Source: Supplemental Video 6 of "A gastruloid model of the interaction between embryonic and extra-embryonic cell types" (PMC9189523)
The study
The authors grow gastruloids, 3D aggregates of mouse embryonic stem cells (mESCs), with or without added extraembryonic endoderm (XEN) cells, and compare how the aggregates develop. About 200 cells are seeded per well in N2B27 medium, and the WNT activator CHIR99021 is given from 48 to 72 h after seeding.

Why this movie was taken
It is one of three movies (6–8) of standard gastruloids made from mESCs only, for comparison with mixed aggregates (movies 3–5). The mESCs carry a Sox1-GFP reporter: green reports expression of SOX1, a neural progenitor marker. Grey appears to be transmitted light. Single panel, live imaging in a glass-bottom chamber, every 40 min for 24 h from 72 h after seeding (37 frames). A single z-plane is shown in the matching figure. No clock or scale bar is printed.

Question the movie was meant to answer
Where and when is SOX1 expressed in a gastruloid without XEN cells, and how are the expressing cells arranged?

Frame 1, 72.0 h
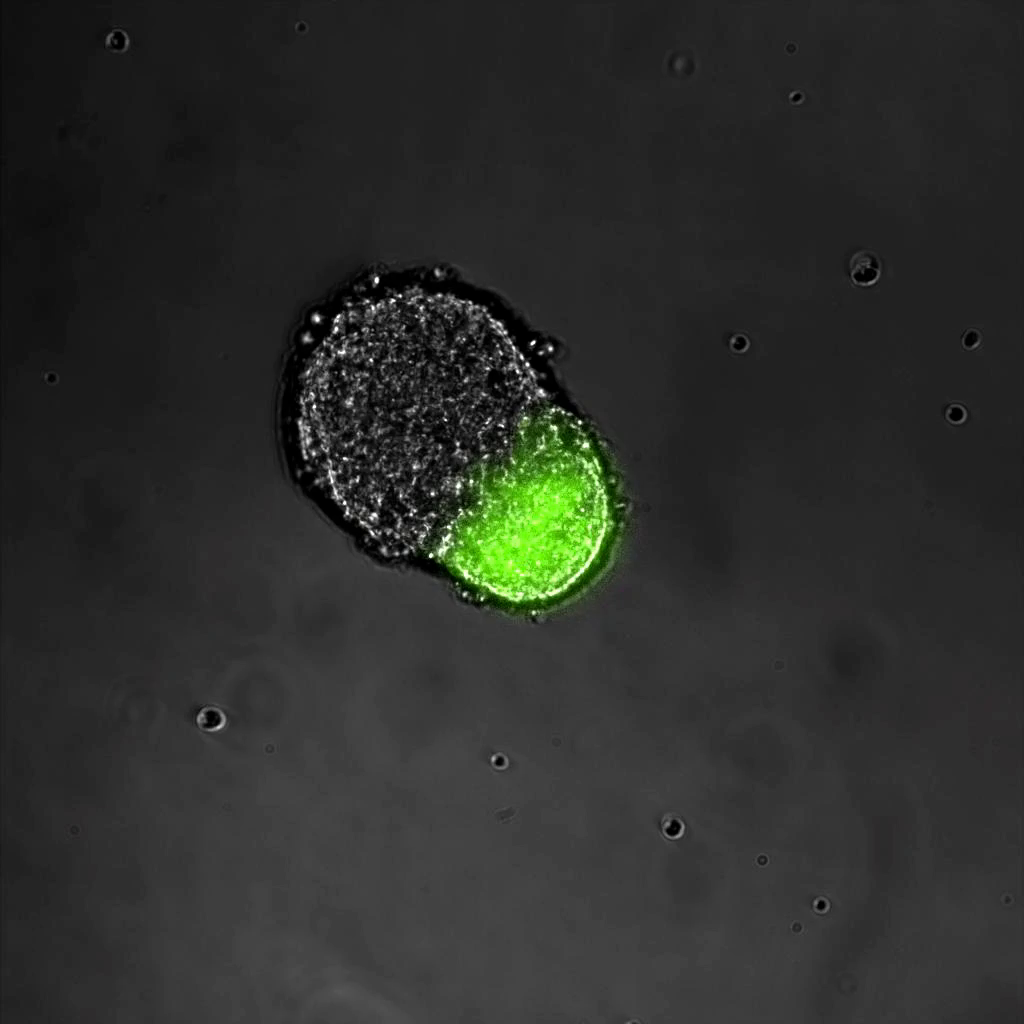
This is a gastruloid, an aggregate of mouse embryonic stem cells that is starting to organise itself without extraembryonic tissue. In N2B27 alone, such aggregates mostly take a neural fate and express Sox1-GFP throughout (PMC4302915). In other gastruloids, the CHIR pulse activates WNT signalling and promotes primitive-streak-like and mesodermal fates, after which the aggregate elongates, with neural and mesodermal progenitors forming along its axis. With no XEN cells present, this movie asks where and how the stem cells alone deploy SOX1.

The aggregate is already polarised: Sox1-GFP is concentrated in a rounded lobe at one end, and the larger lobe shows almost none. Polarity this early is plausible, since other gastruloids can polarise T/Bra by 48 h, before CHIR (PMC11607688). The boundary is fairly sharp and coincides with a shallow waist, so the two populations may be sorting by adhesion or growing differently; local induction could also set the pattern. SOX1 must have switched on before filming, and because GFP outlasts transcription, brightness also reflects past expression. Such a large, strong domain is early: in that published time course Sox1 stays very low, in under a tenth of cells, until 72 h. The expressing cells form a compact mass, with no lumen or epithelial tube evident in this plane. A few rounded cells cling to the surface, probably shed. Without a T/Bra marker, this pole cannot be called anterior or posterior.

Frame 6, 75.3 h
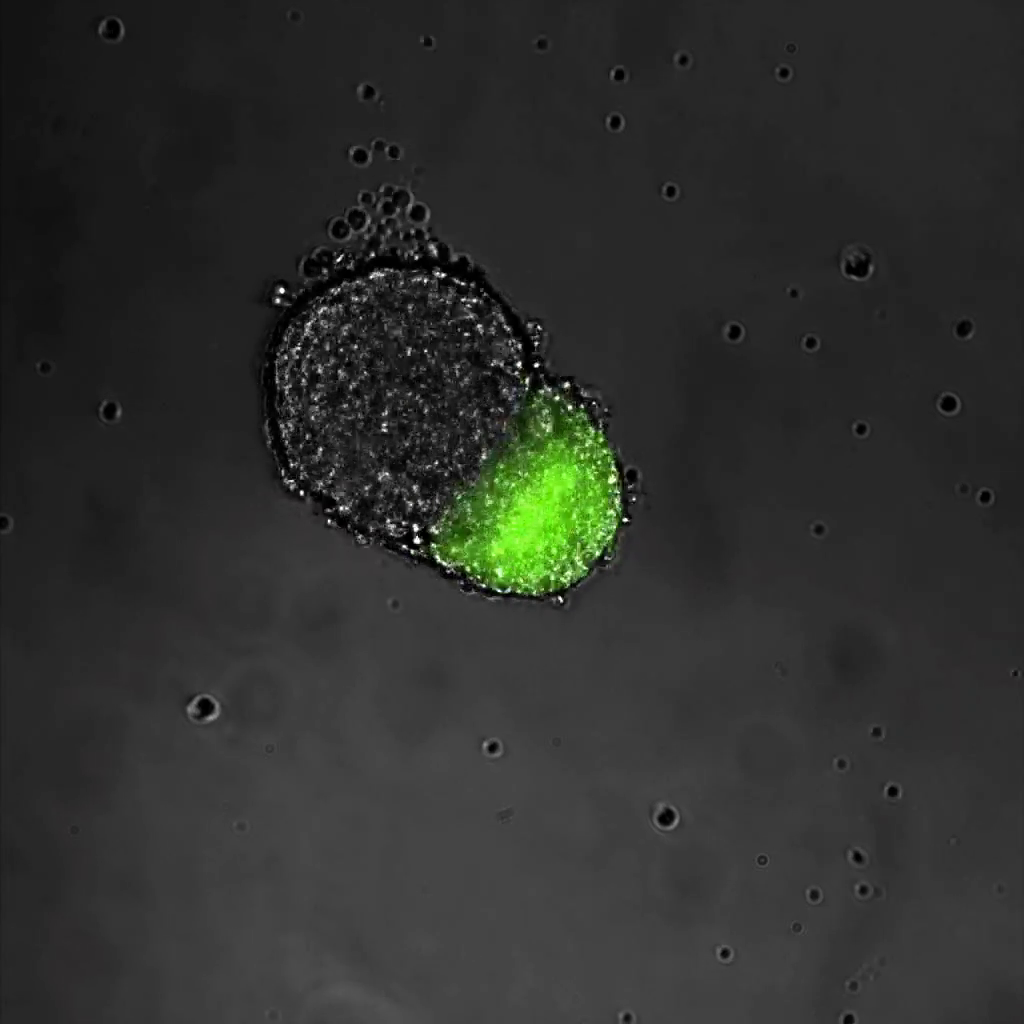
The gastruloid keeps its two-part organisation while its SOX1-negative part grows: over just more than three hours the body lengthens by about a tenth with almost no widening, yet SOX1 expression neither spreads into the larger lobe nor retreats from its own end. The Sox1-GFP lobe keeps its area and roughly its brightness, while its edge straightens and the notch beside it deepens on one flank. The gain therefore falls mainly in the SOX1-negative lobe, and the stable reporter boundary argues against a wave of induction crossing the aggregate during this interval. A smoother interface would fit two cell populations minimising contact through different adhesion or cortical tension. The body also rocks by roughly ten degrees and back, so a slightly different view could contribute to these changes.

Rounded cells progressively collect outside the SOX1-negative pole, first a few and then a loose cluster, with no evident reporter signal. They are probably dying or poorly adherent cells extruded from the aggregate, but drift of already loose cells could add to the pile. The main body remains compact, so this loss has not disrupted its patterning.

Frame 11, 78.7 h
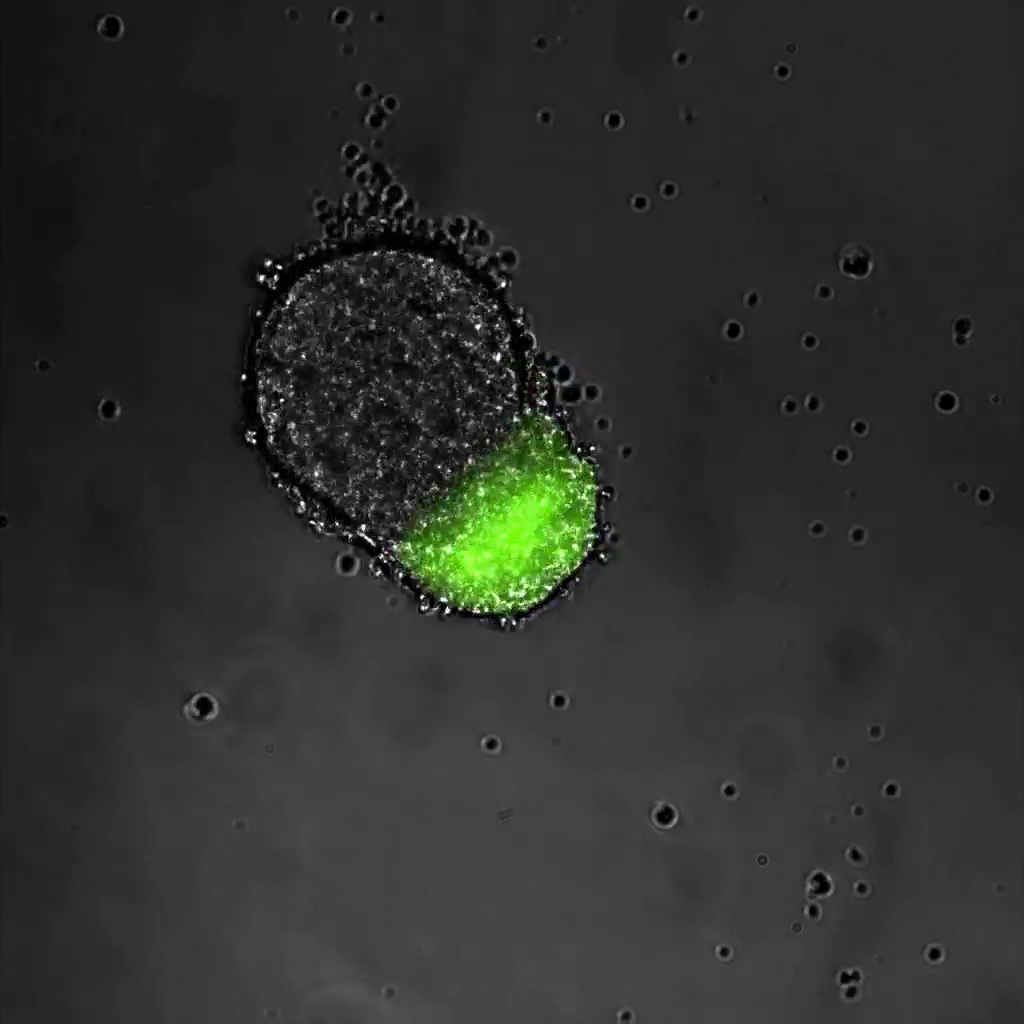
The gastruloid holds its polarity while the whole body turns: SOX1 expression stays confined to the same pole, and both lobes first rock back a few degrees, then swing together by roughly 15 degrees after 77.3 h. The axis does not lengthen, so this looks like a loosely held aggregate rolling, not elongating. The Sox1-GFP domain moves with its lobe and gains no clear ground, further evidence that expression belongs to a stable cell population.

Within that domain, reporter signal is strongest in the core and dimmer toward the SOX1-negative tissue. Cells near the interface may express less SOX1 or have begun later, or the two populations may overlap there; a tilted interface or thinner tissue in this plane would look similar.

Rounded cells keep accumulating around the SOX1-negative pole and now also beside the waist, without evident reporter signal. Shedding probably continues, though rolling could also redistribute loose cells. The SOX1-negative lobe nevertheless enlarges slightly, so proliferation probably outpaces any loss.

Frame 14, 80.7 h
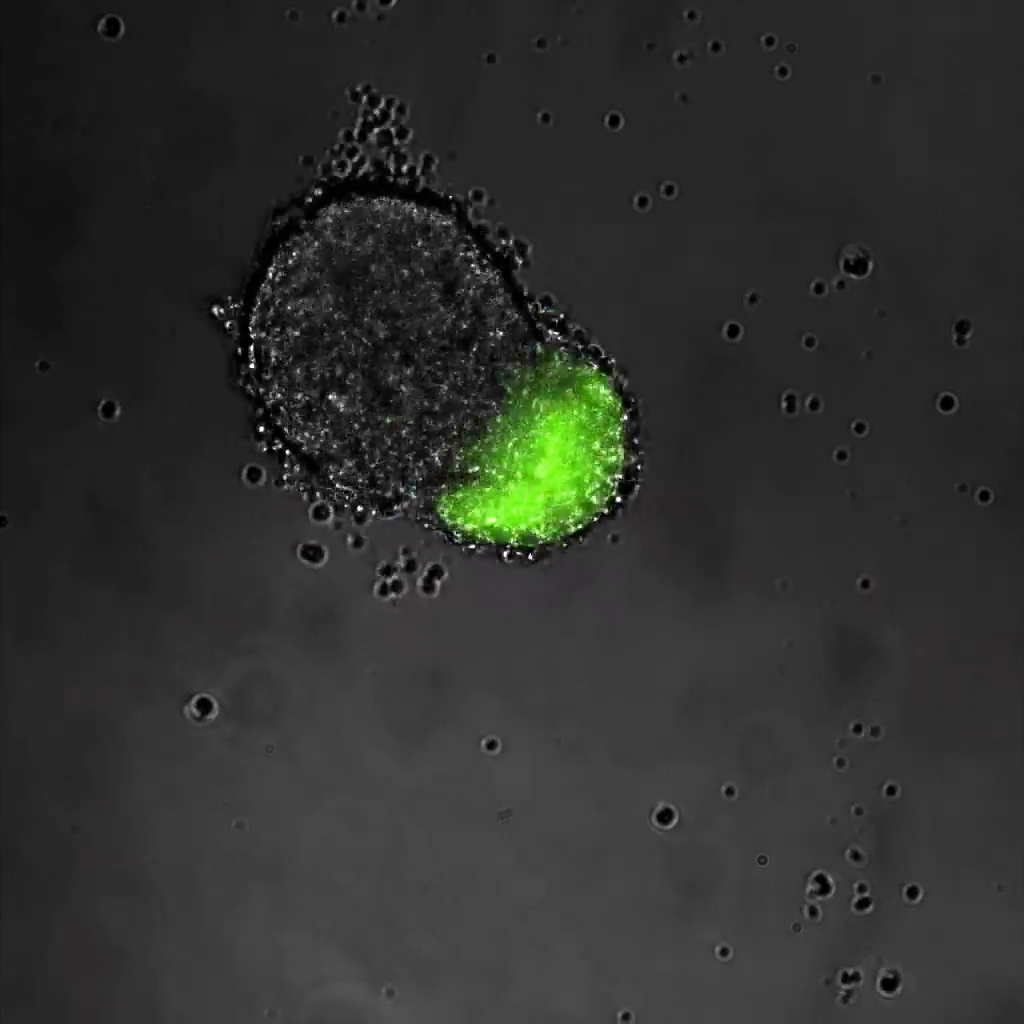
The gastruloid keeps SOX1 expression confined to one pole while the body rocks and rolls: it tips about 10 degrees further in the direction of its last swing, then reverses and swings back past its orientation at 78.7 h by some 13 degrees. Its outline gains about 5% in length and slightly less in width, with no growth of the Sox1-GFP area, so this looks like general growth of SOX1-negative tissue in a loosely held aggregate more than elongation.

The Sox1-GFP domain does not expand, but it becomes more crescent-like. SOX1-negative tissue bulges into its inner face, and a notch appears on the flank that had been smooth. The SOX1-negative lobe may be rounding up against a less cohesive neighbour, as in differential-adhesion sorting, although rolling could bring a differently shaped section into this plane. Reporter signal still fades toward the interface on one side but ends sharply on the other; a tilted boundary could produce that asymmetry.

A cluster of rounded cells near the waist is left behind as the body moves on, supporting the view that they are no longer integrated. None shows evident Sox1-GFP.

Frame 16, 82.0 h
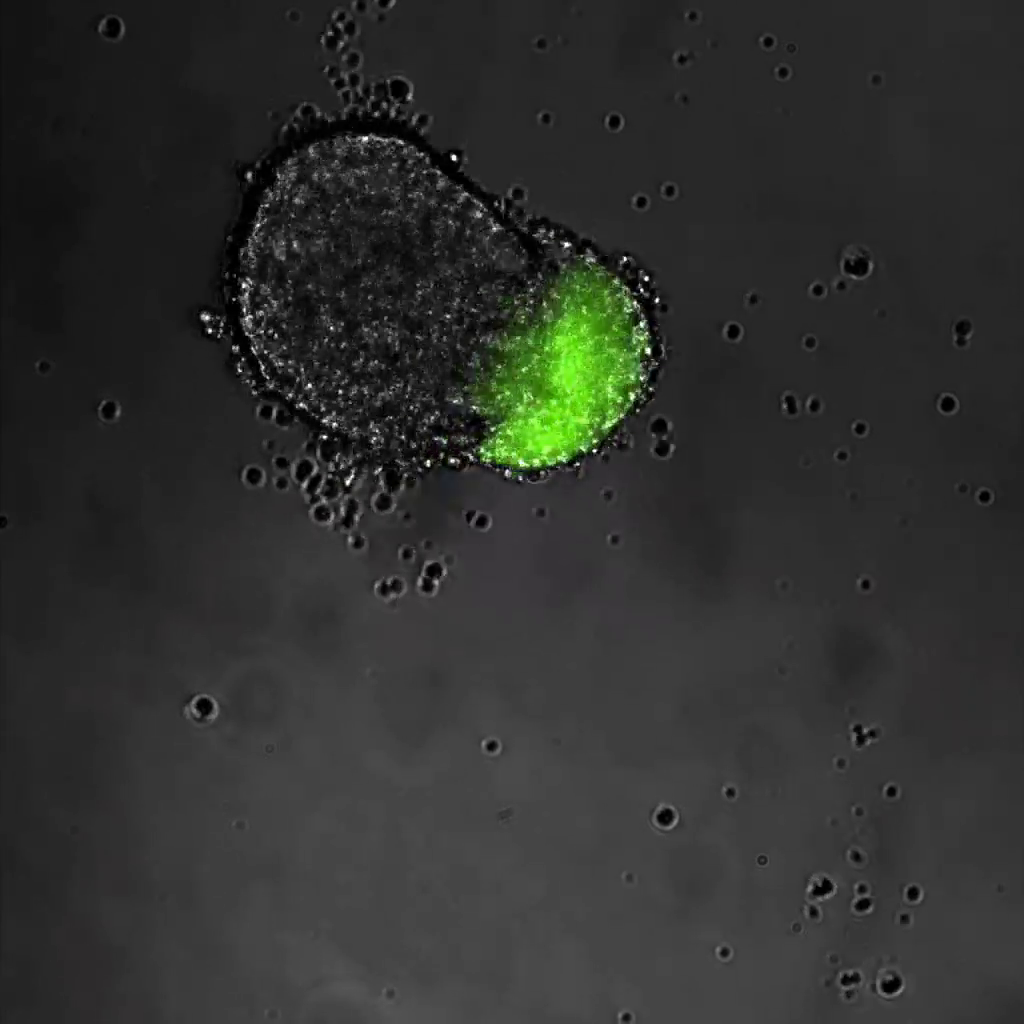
The gastruloid keeps SOX1 expression at one pole as the body swings roughly another 10 degrees in the same direction. Its long axis changes too little to distinguish elongation from a new section through a rolling body.

Within the Sox1-GFP lobe, the bright core stays toward the outer side, while a dimmer band now fills the previously concave inner face. Cells there could be raising SOX1 expression, but the speed of the change and the concurrent turn make a tilted or overlapping interface more likely. The crescent seen at 80.7 h was therefore probably a passing view, and weak evidence for sorting.

Rounded cells gather on the SOX1-negative flank beside the waist, mostly after 81.3 h, where the tissue edge is ragged while the opposite flank stays smooth. This fits local shedding, though rolling could expose cells already loose beneath the body. They show no evident Sox1-GFP, but dying cells can leak GFP, so the reporter does not show which tissue they came from.

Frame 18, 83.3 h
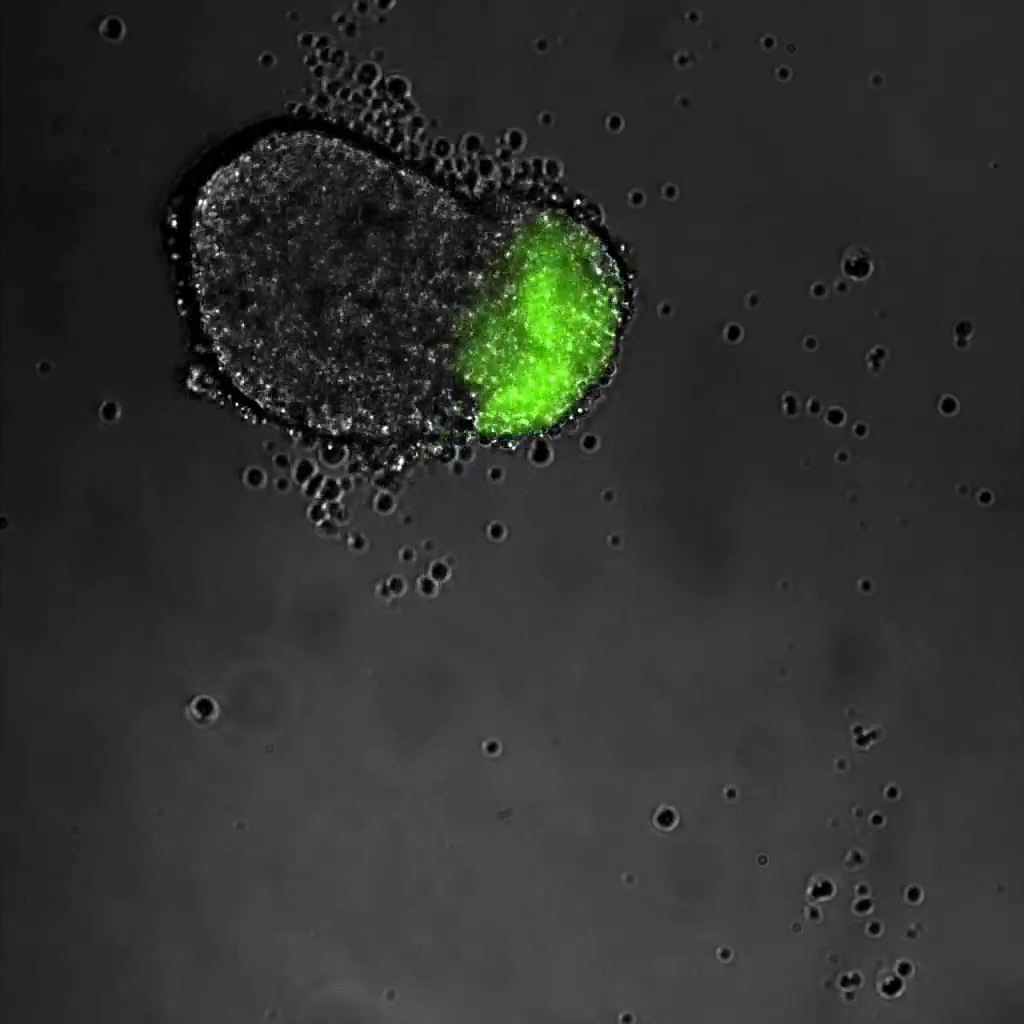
The gastruloid holds SOX1 expression at one pole while the body shifts and turns by another 10 degrees or so, with no clear lengthening. The Sox1-GFP domain keeps its size, bright core and dimmer inner band. That band has now persisted through this interval, so it is less likely to be a momentary view; it could mark cells with lower SOX1 expression or a stable overlap between the two populations.

Rounded cells now gather on the other flank, a small group in the waist at 82.7 h and a dense band by 83.3 h, extending from the SOX1-negative lobe to the shoulder of the SOX1 lobe. Many occupy previously clear medium, so simple uncovering does not explain them all; shedding, or cells swept there by the moving body, could. This flank is therefore no longer spared, as it seemed at 82.0 h. These cells too lack evident Sox1-GFP.

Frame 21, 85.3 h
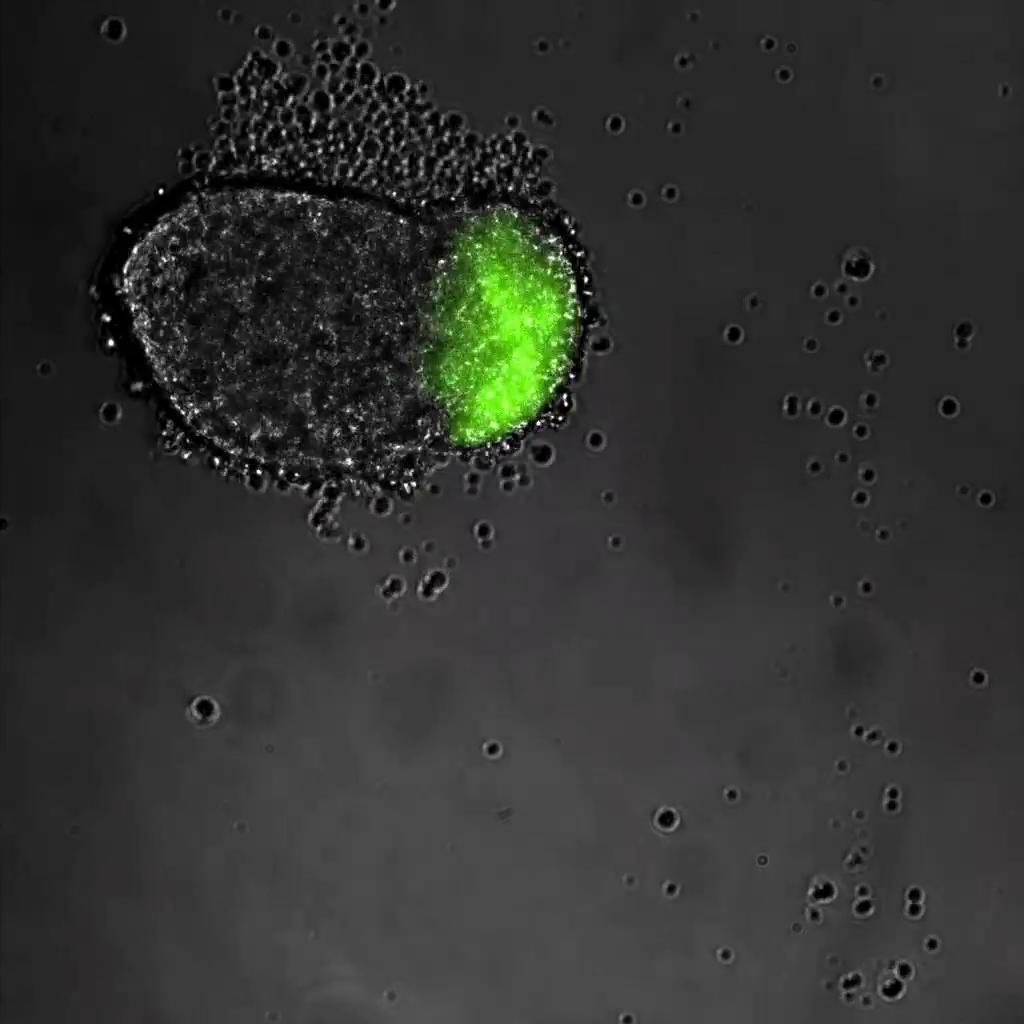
The gastruloid keeps SOX1 expression at one pole while its SOX1-negative lobe elongates and tapers. From 84.0 h the far end of that lobe narrows steadily from broadly rounded to tapered, the body lengthens by about 7% with no widening, and the waist on the flank facing the dense cell pile becomes shallower. This looks like early axial remodelling of the SOX1-negative tissue; the body is still shifting and turning by about 10 degrees, so a new view could exaggerate it. The Sox1-GFP domain keeps its extent, outer bright core and dimmer inner band, so expression is not visibly invading neighbouring tissue and the added length lies outside it.

On the piled flank, rounded cells build from a band into a thick sheet. Some occupy space the body has just left and may have been uncovered, but others fill medium that was clear at 83.3 h, which supports continued shedding or outward displacement. They still lack evident reporter signal. The opposite flank advances over some loose cells, so fewer there need not mean that shedding has stopped.

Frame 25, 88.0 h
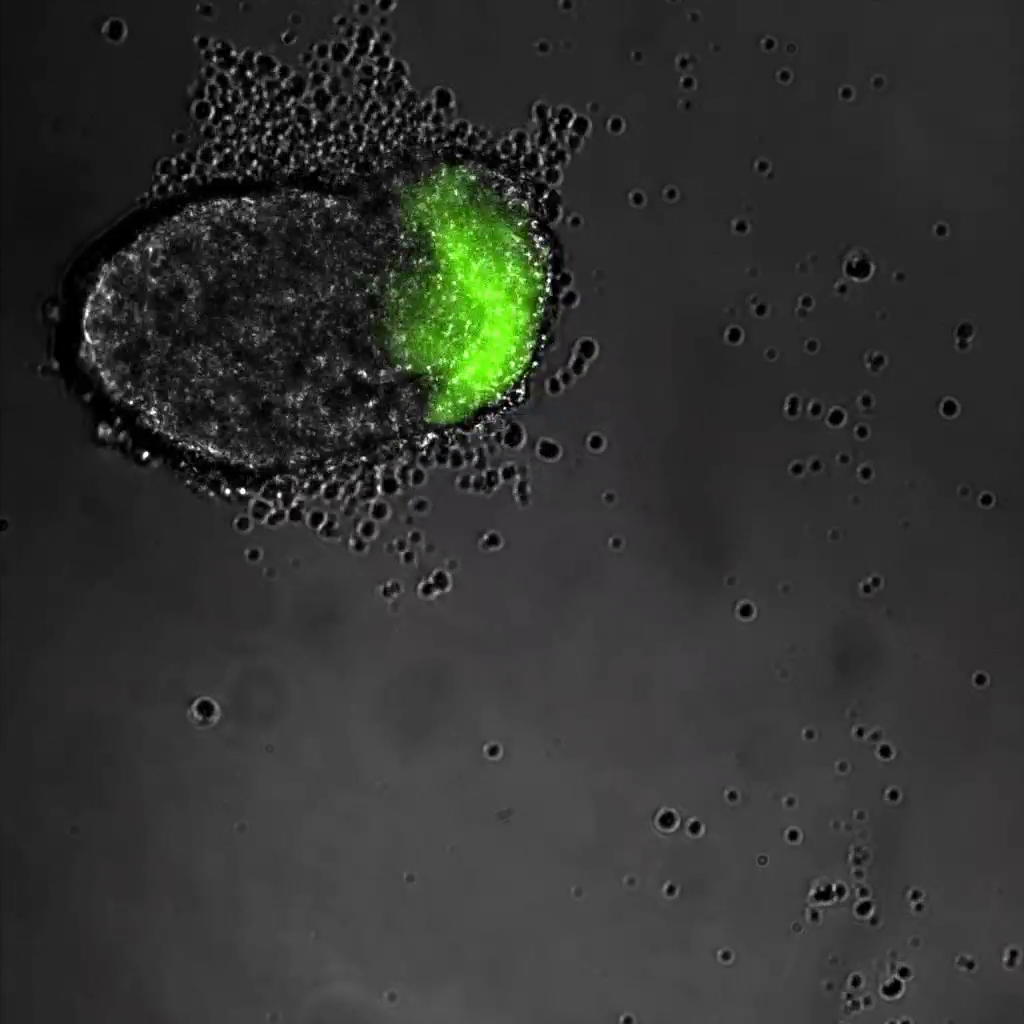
The gastruloid keeps SOX1 expression at one pole, but the arrangement inside that domain becomes clearer. The brightest Sox1-GFP resolves into an arc along the outer side, while the dimmer inner band becomes a rounded bulge into SOX1-negative tissue, mainly by 88.0 h. Allowing for the body's shift, the domain gains little ground along the axis and widens across it by less than a tenth, so this is not a spreading wave of induction. The bulge could be lower-expressing or newly expressing cells, or SOX1 tissue overlapping its neighbour at depth; the body also turns several degrees, so a new section could produce it.

The SOX1-negative lobe keeps its taper: its extreme tip is slightly blunter at 88.0 h, but the lobe behind the tip stays as narrow as at 85.3 h or narrower, and the body is a little longer. Persistence through a further turn favours real remodelling over a passing view.

The SOX1 lobe swings into the cell pile, probably pushing loose cells outward at its shoulder. More rounded cells gather on the opposite flank: some were probably uncovered as the body withdrew, but others occupy previously clear medium, consistent with continued shedding or displacement.

